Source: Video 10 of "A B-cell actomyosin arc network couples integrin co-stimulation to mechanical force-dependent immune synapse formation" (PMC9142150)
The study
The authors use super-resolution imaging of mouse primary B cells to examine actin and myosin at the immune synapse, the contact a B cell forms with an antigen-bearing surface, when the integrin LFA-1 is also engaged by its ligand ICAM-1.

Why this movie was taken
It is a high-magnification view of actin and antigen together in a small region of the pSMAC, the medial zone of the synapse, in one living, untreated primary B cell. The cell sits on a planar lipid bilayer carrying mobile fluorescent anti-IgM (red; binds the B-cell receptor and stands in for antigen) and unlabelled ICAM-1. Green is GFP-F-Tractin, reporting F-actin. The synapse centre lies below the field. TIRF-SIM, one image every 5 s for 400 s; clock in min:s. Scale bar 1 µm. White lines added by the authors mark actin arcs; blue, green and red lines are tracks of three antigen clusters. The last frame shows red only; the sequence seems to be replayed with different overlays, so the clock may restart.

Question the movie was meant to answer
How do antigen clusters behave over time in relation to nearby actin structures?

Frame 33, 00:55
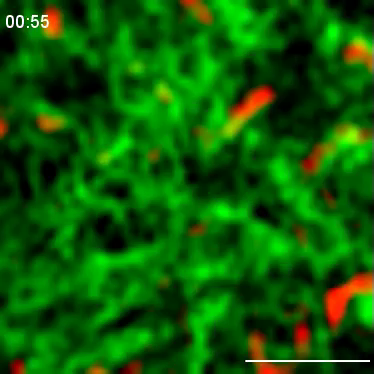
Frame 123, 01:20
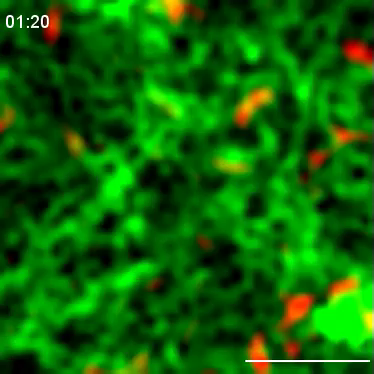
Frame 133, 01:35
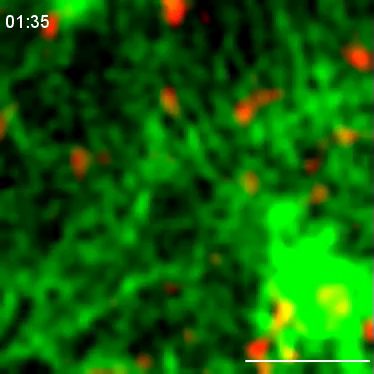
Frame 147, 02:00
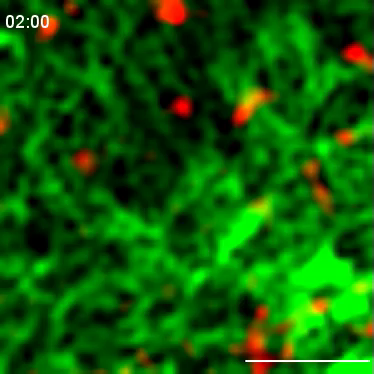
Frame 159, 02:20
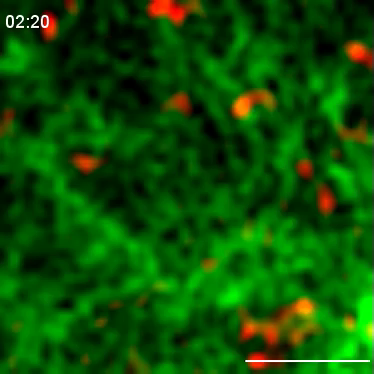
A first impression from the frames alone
Dense F-actin patch grows outward against the arc flow and collapses within about 30 s. Seen: the patch edge advances outward at nearly 3 µm/min from 01:20 to 01:35, several times arc speed and in the opposite direction, then breaks into islands by 02:00. Established: B cells can form Arp2/3-built actin foci. Inference: this is probably a local burst of branched assembly and severing inside a contractile pSMAC, possibly an actin-rich protrusion probing the antigen surface. The background describes arcs and does not predict this. An actin-rich membrane fold entering the TIRF layer could look the same, and the signal is saturated.

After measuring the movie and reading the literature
Actin patches can surge outward against inward flow
In one B cell, a dense actin patch near the centre of its contact with antigen twice spread or moved outward while the surrounding actin cables kept moving inward, and each time it broke up within about half a minute.

The event the first reader saw is there. Beside the large antigen aggregate, a dense actin patch grows from 0.16 to 0.67 µm² between 1:20 and 1:35, then breaks up, its largest piece 0.09 µm² at 2:05. Its edge advances at 1.8-2.8 µm/min depending on direction, while arcs in the same frames move inward at 0.4-0.9 µm/min. The visible episode lasts about a minute, and the decay about 30 s.

Outward motion is not the rule. Of about five swelling episodes in this one cell, two go outward: this one, and 5:05-5:30, when a patch moves 0.49 µm in 25 s, trailing edge included, and dissolves. At 3:20-3:50 a patch swells and shrinks in place, at 4:05-5:00 it fluctuates, and the direction of the small one at 0:20 was not scored. Just before the 1:20 surge the patch was drifting inward. It touches the field edge during that surge, so some area may have entered from outside; that does not explain the 5:05 travel.

Direction was scored in no other cell. Large central patches that enlarge and fragment appear in one of three other F-actin movies opened (Video 8, ICAM-1 panel), but not in the frames viewed of Video 2 or in Video 6. A cell without ICAM-1 is also rich in foci, so integrin dependence is not shown.

The cause is untested. Edge motion opposite to the arcs shows that arc transport did not move it. A spreading burst of assembly is the likeliest reading, and published work on B-cell foci makes Arp2/3 a reasonable guess. With saturated green and no height marker, a fold moving through the TIRF layer is a serious rival. Myosin is not excluded: in Video 6 it is higher in burst pixels than in the same pixels at rest (16.6 versus 5.4), though far below arcs (72.8). Severing and antigen probing are untested. My antigen tracking failed its control, since it missed the known inward drift and includes false peaks at the scale-bar mask, so coupling to antigen is unresolved.

The source figure for this movie crops the patch out, and the text passages read describe only inward arcs. Outward actin waves against inward flow at about 2.5 µm/min are published for primary T-cell synapses. What remains is a possible B-cell example, seen twice in one cell. Unsaturated imaging with height and Arp2/3 markers in more cells would decide it.

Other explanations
(1) Actin-rich membrane fold or cortex moving through the TIRF layer: about 28%. For: very bright compact blob; TIRF is height-sensitive; the field looks hazier at 1:35-1:40; actin-rich pods are known in GC B cells (PMC8236648). Against: surrounding contrast stays 0.17-0.22 and the patch breaks into meshwork. Neither excludes it.
(2) Protrusion pushing on antigen: compatible with the main reading; not testable.
(3) Myosin-driven condensation: about 10%. For: in Video 6, M2A in burst pixels is 16.6 versus 5.4 in the same pixels when not bursting, correlation 0.29; in Video 10 some flow vectors turn toward the patch (centre dx -2 to +5 px per 5 s, few frames). Against: M2A in bursts stays far below bright arcs (72.8), those bursts are mostly peripheral, and contraction should not push the edge outward.
(4) Scaling, SIM reconstruction or drift: about 5%. Against: red unchanged, arcs continuous, recurrence. For: unexplained dimming of the rest of the green field.
(5) Entry of a larger patch from outside the field: may add to the 1:20-1:35 gain; does not explain 5:05-5:30 or fragmentation in view.

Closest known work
Nearest: PMC12936205 (opened, passages): primary T cells on anti-CD3/ICAM-1 bilayers, TIRF-SIM; repetitive outward actin wavefronts coexist with inward flow, actin about 41 nm/s (2.5 µm/min), carrying receptor clusters through WASP. Same: outward, repeated, similar speed and substrate. What is left as new: a B cell, and a compact near-central patch rather than a lamellar front.
PMC6917489 (opened, passages): dynamic Arp2/3 foci in B cells, merging and splitting; no outward travel against arcs in the passages read.
PMC10715734 (opened, passages): N-WASP/Arp2/3 inner foci in splenic B cells; opposite direction, centripetal.
PMC8236648 (opened, passages): WASp-dependent central foci supporting GC B-cell protrusions; no wave-like spread in the passages read.

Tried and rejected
Antigen coupling: inconclusive, and my earlier claim that antigen is not carried is withdrawn. Steps near the patch were inward in the first burst (0.38±0.10 µm/min, 11 steps), slightly outward in the second (-0.24±0.24, 6) and near still in the third (0.13±0.09, 16). The tracker gave only 0.05 µm/min inward over all far steps, versus 1.03 published for pSMAC clusters, and repeated peaks at y=354 lie on the edge of the scale-bar mask, so it fails as a control. A red kymograph also shows a signal shifting outward about 0.3 µm at 50-75 s.
ICAM-1 dependence: not supported; the anti-IgM-only cell has more thresholded actin area, one cell each.
Myosin: no clean exclusion.
Paused or duplicated frames: removed. Red bleed-through: red flat. Drift: arcs continuous.

